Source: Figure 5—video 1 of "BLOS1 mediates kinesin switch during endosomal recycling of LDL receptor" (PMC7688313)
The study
The authors use liver-specific knockout mice, mouse primary hepatocytes and the human liver cell line Hep G2 to study how recycling endosomes, which return receptors to the cell surface, are transported along microtubules by kinesin motors.

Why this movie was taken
It tests the kinesin-2 motor subunit KIF3B. Live Hep G2 cells express RAB11A-GFP (green), a recycling endosome marker. Some also express KIF3B-R-Scarlet (red), a rigor mutant of KIF3B; rigor mutants bind microtubules but cannot move along them. Left: overview. Right: magnified views of box 1 ("Non-transfected", meaning no KIF3B-R) and box 2 ("KIF3B-R transfected"). The boxes are not drawn on the overview in the first frame but are in the last. Confocal imaging, one image per second for 120 s; printed clock in minutes:seconds, 00:00 to 01:59. The file has more frames than time points, so images are repeated and the sequence may play more than once. Scale bar 10 µm.

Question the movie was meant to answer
How do recycling endosomes behave over time in cells with and without KIF3B-R?

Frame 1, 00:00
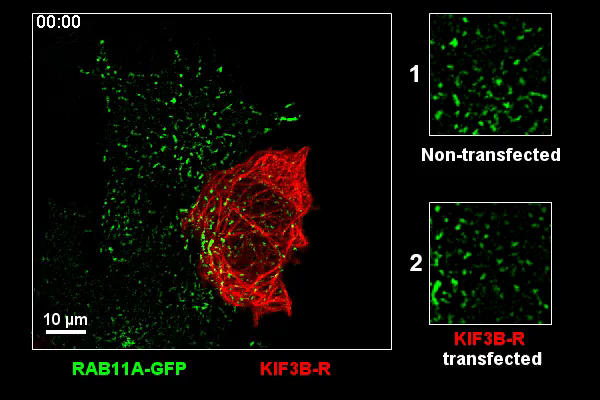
Recycling endosomes carry internalised receptors, including the LDL receptor, back to the plasma membrane, and RAB11A is the GTPase that marks them. They travel on microtubules: kinesins generally pull toward the plus ends, often near the cell periphery, while dynein pulls the other way. KIF3B normally works with KIF3A and the adaptor KAP3 as kinesin-2. Its rigor mutant grips microtubules without stepping, so it could tether any cargo it binds, or obstruct the track for other motors; movement of endosomes in the two kinds of cell is the test.

At the start, one Hep G2 cell expresses KIF3B-R, which decorates long, curved filaments, as expected for a motor locked onto microtubules. They arch around darker rounded areas, probably including the nucleus. RAB11A endosomes in this cell are mostly small puncta, many overlapping or lying beside the filaments, with a brighter, elongated group near the border with its neighbour. That overlap fits tethering, but in such a dense network some would occur by chance. The adjacent cell without KIF3B-R holds scattered puncta and short tubules, some out in its peripheral protrusions, so its endosomes are spread widely. A single time point cannot show which endosomes are moving.

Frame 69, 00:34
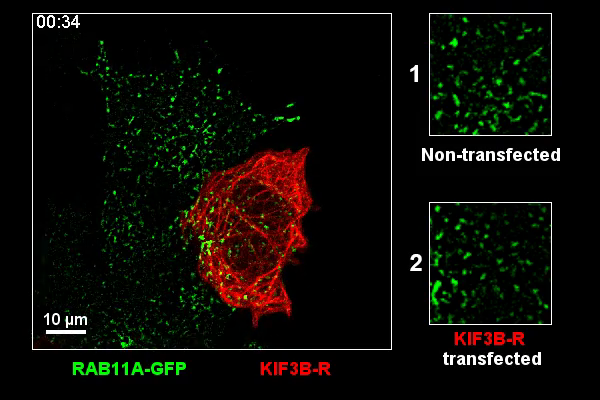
RAB11A endosomes keep rearranging in the cell without KIF3B-R: the pattern of puncta and short tubules in its cytoplasm changes within seconds, while its overall spread stays the same. This fits ongoing two-way transport by kinesins and dynein, mixed with pauses and diffusion. Endosomes in its protrusions stay largely in place, including the tubules at the tip near the neighbour, perhaps docked or trapped there.

In the KIF3B-R cell, the decorated filaments hardly move, as expected for a motor that grips microtubules without stepping. The bright endosome group near the border stays in that area, but its elongated pieces regroup into a more compact, branched cluster. Its members are therefore confined rather than frozen, probably shifting locally through other motors, loose tethers or membrane remodelling. Individual endosomes cannot be tracked reliably here, and both magnified views look unchanged even though the overview changes, so their stillness is not evidence of arrest.

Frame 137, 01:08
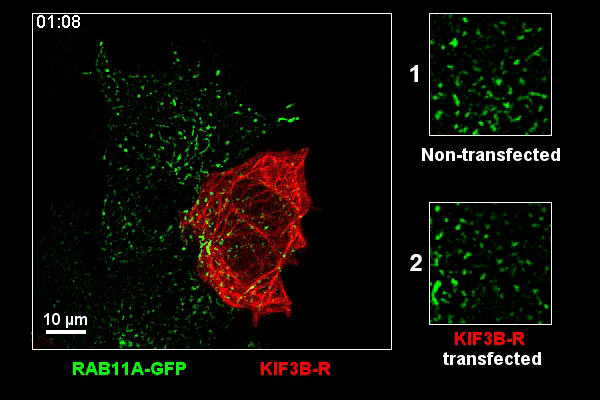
In the KIF3B-R cell, most RAB11A endosomes stay confined, but at least one moves along the decorated microtubules. Near the lower edge, a compact endosome at 00:34 draws out into a tubule along a thick filament bundle by 00:46. The tubule stretches to about 5 µm, its rear end clears, and by 01:08 the signal lies roughly 3 µm farther along the same bundle. The filaments hardly shift there, so the membrane is moving over them. That averages below 0.1 µm per second, slow beside the roughly micrometre-per-second runs typical of free kinesin or dynein cargo; an active motor is probably dragging membrane that tethers or bound motors hold back. The border cluster reshapes without dispersing, so confinement is common but arrest is not complete.

In the cell without KIF3B-R, the endosomes in the cytoplasm form a new pattern every few seconds, and by 01:08 many lie in short curved chains and tubules, probably following microtubules. They show no net shift toward the periphery or centre, consistent with balanced two-way traffic. The tubules at its protrusion tip stay put, so low mobility alone does not demonstrate a KIF3B-R effect.

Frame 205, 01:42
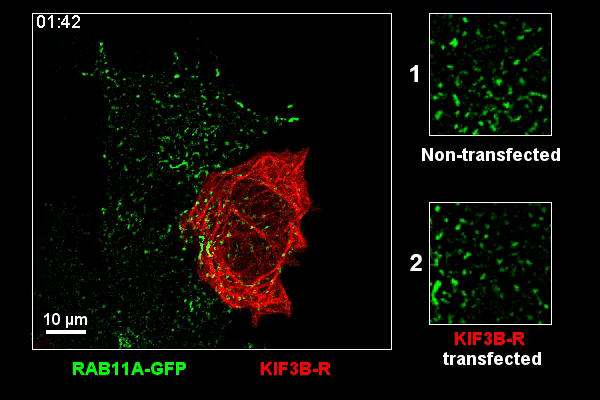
In the KIF3B-R cell, the endosome near the lower edge probably changes microtubule tracks. Where decorated filaments meet, its tubule shortens, bends at about 01:12 and then sits as a compact patch for some 10 seconds. From 01:30 it draws out again, this time along a different, arching filament and back toward the border side, and at 01:42 it still spans 4 to 5 µm as a thin curve. A pause at a junction followed by departure along another arm is what a cargo with several motors would do, so an endosome can still travel, slowly, on KIF3B-R-coated tracks. The signal can be followed through successive images, though exchange with a neighbouring endosome at the junction cannot be excluded.

Most others remain confined: the border cluster opens again into two roughly parallel strands, distinct by 01:25 and lined up along the filaments. Smaller puncta elsewhere change pattern only in part.

In the cell without KIF3B-R, endosomes keep redistributing throughout the cytoplasm. Near the KIF3B-R cell, several join or align into a longer, curved tubule or chain by 01:37, which remains at 01:42. Whether membranes fused cannot be resolved. Endosomes at the protrusion tip remain in place, again showing that local retention does not require the rigor motor.

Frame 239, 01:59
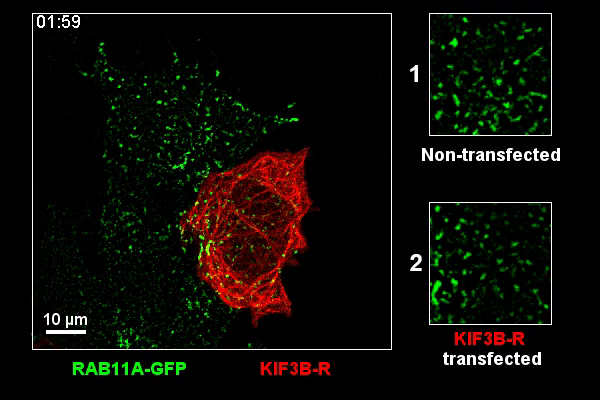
In the cell without KIF3B-R, endosomes pass through brief alignments rather than building lasting structures. By 01:45 the curved chain near the KIF3B-R cell is joined by a longer, straighter streak that runs roughly parallel to the shared border. The streak separates from the chain, shortens and breaks up within about ten seconds, while the chain condenses into an elongated cluster that is still there at 01:59. Several endosomes probably shared a microtubule track and then separated, although tubule extension followed by fission or retraction would look similar.

In the KIF3B-R cell, the tubule on the arching filament thins as it stretches and its signal separates into pieces on either side of the dip in the arc. One piece moves on and becomes compact by about 01:52, some 3 µm from the junction where it paused. This looks like a membrane pulled until it divided, though thinning below detection would look the same. The two border strands meanwhile keep their places beside nearly stationary filaments. Most endosomes in this cell are therefore confined while a few advance slowly, as expected if rigor motors tether endosomes or obstruct their tracks. With one expressing cell and stable endosomes also at the neighbour's protrusion tip, the movie cannot separate these mechanisms or show how strongly KIF3B-R slows recycling.

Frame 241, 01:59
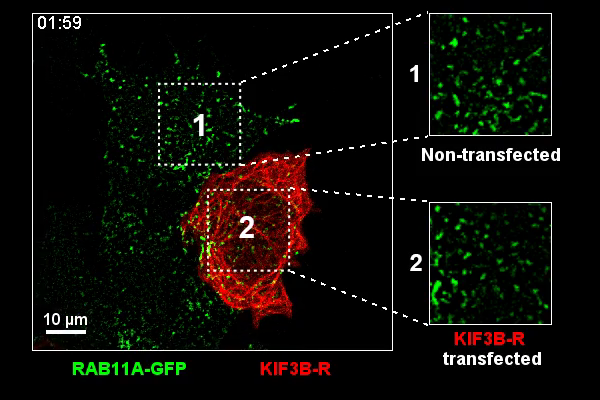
The endosomes and microtubules show no further change, since the clock stays at 01:59 and only the box outlines have been added.

The boxes show which endosome populations are being compared. Box 1 samples the most crowded part of the cell without KIF3B-R, beside an endosome-poor round area that is probably its nucleus; puncta and short tubules kept redistributing there. It leaves out the stable endosomes at the protrusion tip. Box 2 covers the middle of the KIF3B-R cell and cuts through the border group, taking in only the inner strand at its edge, and it leaves out the lower bundles where a tubule travelled. Its RAB11A signal is sparser and mostly punctate apart from that strand.

That contrast could reflect tethered or obstructed endosomes forming fewer tubules. However, box 2 also spans the darker rounded areas, probably including the nucleus, where fewer endosomes would be expected anyway, and RAB11A-GFP expression may differ between cells. The comparison therefore fits kinesin-2 contributing to recycling endosome transport, but testing that would need tracks from matched regions of many cells.

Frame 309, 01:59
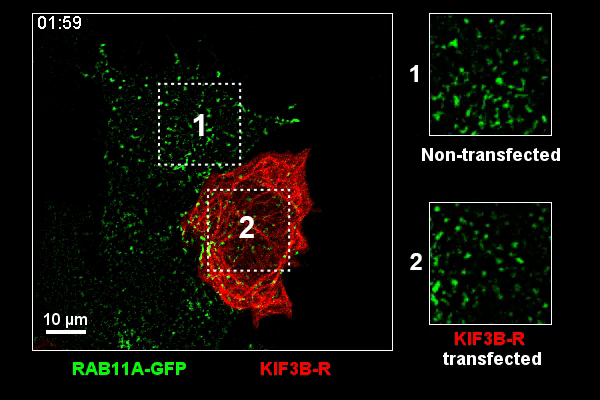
RAB11A endosomes rearrange in both magnified regions while the overview stays frozen at 01:59. The close-ups now replay the same recording from 00:00 at the original rate, and have reached about 00:04, so they enlarge events already covered rather than add new ones.

Within those four seconds the cell without KIF3B-R redistributes many of its endosomes: the curved tubules in the lower part of box 1 give way to a different set of short pieces, and a bright punctum appears near the centre. A few puncta keep their places. This fits motor-driven runs mixed with pauses, though movement through the focal plane could contribute.

In the KIF3B-R cell, several puncta can be matched at nearly the same positions, as expected if rigor motors tether them or block their tracks. The inner strand of the border group, at the edge of box 2, stays there with only a small change in outline. The contrast supports reduced mobility, but so short an interval cannot give speeds.

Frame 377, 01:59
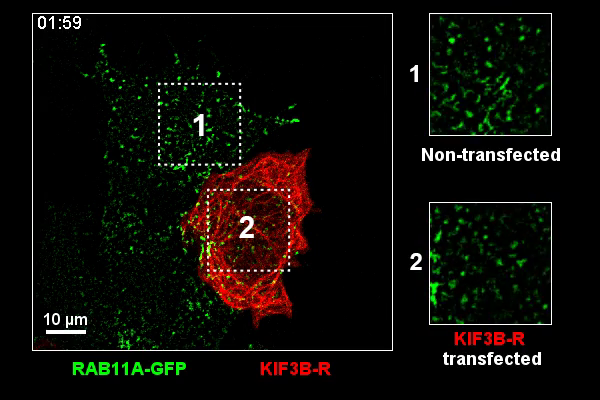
RAB11A endosomes in the cell without KIF3B-R repeatedly line up along shared paths and then separate, as expected if they switch between runs and pauses on microtubules. In this stretch, a replay of about 00:04 to 00:38, the bright punctum near the centre of box 1 stays briefly, then a cross-shaped cluster occupies the area and gives way to straight diagonal streaks. A branched tubule also appears below them. The cross could mark intersecting microtubules where endosomes pause or change track, but the microtubules are unlabelled in this cell, and chance overlap or membrane tubulation would look similar.

In the KIF3B-R cell, the pattern turns over less: several puncta near the upper corner of box 2 keep nearly the same places, and the inner border strand holds its position while its outline changes as it becomes bridged to the outer one. One punctum near it becomes elongated. Half a minute in place for individual puncta fits tethering or blocked tracks, with local motion remaining. The lower endosome density in box 2 makes change less conspicuous, so tracking is still needed.

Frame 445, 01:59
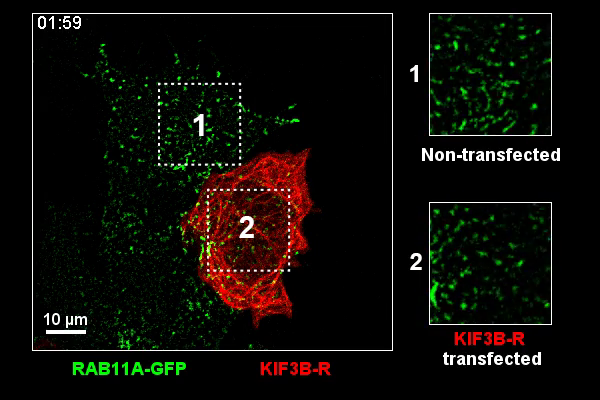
RAB11A endosomes in the cell without KIF3B-R gather repeatedly at one site and then disperse, as expected if several microtubule tracks meet there. In this replay of about 00:38 to 01:12, parallel streaks just off the centre of box 1 condense into a bright cluster that peaks near 01:00, becomes branched and gives way to separate straight streaks. By the end these are mostly short pieces and curved chains in the lower half. It is the same site where the cross-shaped cluster formed. Endosomes probably arrive, pause and leave along different tracks, although membrane tubulation followed by fission would look similar.

In the KIF3B-R cell, many endosomes remain punctate and the inner border strand keeps its place at the edge of box 2, where the crop cuts part of it off. Not all are static: the elongated punctum beside that strand persists through several images, then is no longer distinct, and at about 01:10 endosomes near the border line up briefly in a slanting streak along decorated filaments. Some may have escaped a tether or been moved by another motor. This supports slower turnover with KIF3B-R rather than complete arrest.

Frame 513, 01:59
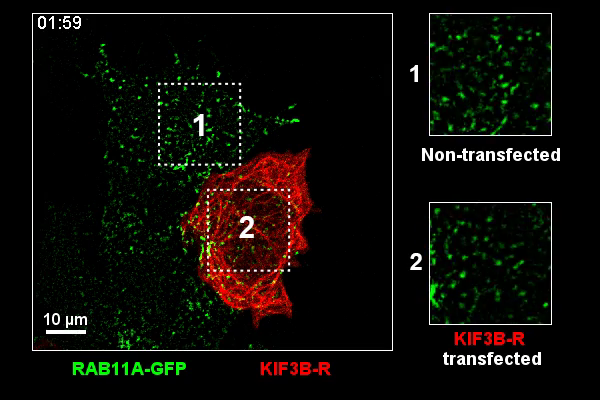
RAB11A endosomes in the cell without KIF3B-R keep forming and losing short-lived tubules and chains, as expected if they move along microtubules in runs broken by pauses. In box 1, replaying about 01:12 to 01:46, the curved chains give way to branched tubules, then to a long diagonal streak near one corner. That streak is soon gone, and a slanting chain forms across the lower half and breaks up. By the end most endosomes are small pieces, with one curved tubule remaining: the streak beside the shared border seen earlier in the overview. Gradual fading, or focus drift, could hide thin tubules. One punctum near the side of box 1 holds its place almost throughout, so some endosomes stay put without the rigor motor too.

In the KIF3B-R cell, a punctum near the corner of box 2 also persists, and so does the inner border strand. It looks broken at times only because the whole cell creeps a fraction of a micrometre toward its neighbour and the strand slips partly out of the box; in the overview it stays continuous. Tethers or blocked tracks probably limit its escape. Other puncta do rearrange, so the difference is one of degree.

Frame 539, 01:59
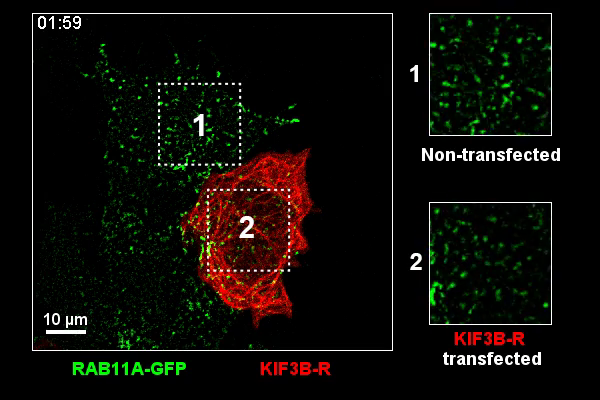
In the cell without KIF3B-R, RAB11A endosomes keep switching between extended and scattered arrangements, as expected for runs and pauses on microtubules. In this last stretch, a replay of about 01:46 to 01:59, the curved tubule at the lower edge of box 1 first reaches further into the box and straightens, so a motor may be pulling it along a track, then is no longer distinct. A slanting chain briefly occupies the lower half and breaks up, leaving short pieces and a cluster just off centre, again near the site where endosomes gathered earlier. That recurrence supports a meeting point of tracks, though chance crowding remains possible. The punctum near the side of box 1 still holds its place.

In the KIF3B-R cell, puncta near two opposite corners of box 2 stay put, and the inner border strand remains at the edge. Puncta in between do rearrange, and a faint beaded streak lies along decorated filaments near the border. Over the full two minutes, the endosome pattern in box 1 keeps a correlation of only 0.44 with itself after 10 seconds, against 0.81 in box 2. Endosomes in the KIF3B-R cell are therefore slower to redistribute, probably because the rigor motor tethers or obstructs many while others keep moving locally.

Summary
Recycling endosomes, marked by RAB11A, carry receptors such as the LDL receptor back to the cell surface along microtubules. Kinesins and dynein probably share this transport, giving runs, pauses and local returns. In the cell without KIF3B-R, endosomes rearranged throughout the cytoplasm within seconds without net drift toward centre or periphery. They formed transient chains or tubules, such as the curved one near the neighbour (01:37–01:42), joined by 01:45 by a straighter streak that soon broke up. Endosomes at the protrusion tip stayed put.

In the other cell, KIF3B-R decorated nearly stationary, curved filaments, as expected for a motor locked onto microtubules. Endosomes near the border lay in two strands that became bridged by 00:34 and were distinct again by 01:25, but never left that area. One endosome did travel: from 00:34 it stretched into a tubule of about 5 µm, crept roughly 3 µm along a bundle by 01:08, paused where filaments meet, then drew out along another filament and separated into pieces after 01:42. Once the clock stopped at 01:59, the close-ups replayed the same two minutes enlarged.

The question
Partly. Without KIF3B-R, endosomes redistribute quickly and repeatedly form short-lived chains and tubules. With it, most are punctate and locally confined, but a few still move slowly on the decorated tracks. After 10 seconds the endosome pattern correlates with itself at 0.44 in box 1 and 0.81 in box 2. Box 1 is more crowded, but patches with similar numbers of puncta still differ (medians 0.58 without and 0.75 with KIF3B-R), with overlapping ranges. The overview at 00:00 and 01:42 shows the persistent border group, and the close-ups after 01:59 show the contrast best; they replay the recording, so they are not a second test. This fits kinesin-2 helping to move recycling endosomes, but rigor motors could either tether endosomes or block tracks used by other motors. There is one expressing cell and box 2 spans probable nuclear areas. Population speeds, directions and receptor recycling remain unmeasured.

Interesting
1. In the KIF3B-R cell, a tubule slides along decorated filaments, pauses at a junction and leaves by another arm. Its track change is fairly clear; which motors pull is not. It suggests rigor motors slow membrane rather than seal the track. With a rigor kinesin-1 at low expression, vesicles still run at near-normal speeds on decorated microtubules [PMC9998657]. Labelling KIF13A and dynein with RAB11A, and repeating at graded KIF3B-R levels, would test tethering against obstruction.

2. Endosomes in box 1 gather repeatedly just off centre, the most heavily used spot in the box, and paths summed over two minutes tend to fan out from this area near the probable nucleus. It may be a microtubule-organising centre or a crossing of tracks. My confidence is moderate for the gathering and low for its cause. Imaging labelled microtubules and a centrosome marker, and comparing gatherings at crossings with randomised positions, would test it.

3. KIF3B-R filaments look thick, curved and nearly immobile, so the rigor motor may bundle or stabilise microtubules and change traffic indirectly; a rigor kinesin-1 does bundle them at high expression [PMC9998657]. Their appearance is clear, but there is no labelled control network, so my confidence is low. Tubulin imaging, nocodazole resistance and a different rigor kinesin as control would help, as would rapid KIF3B inhibition without a rigor motor. Endosomes held at the neighbour's protrusion tip show that retention can also occur without it.

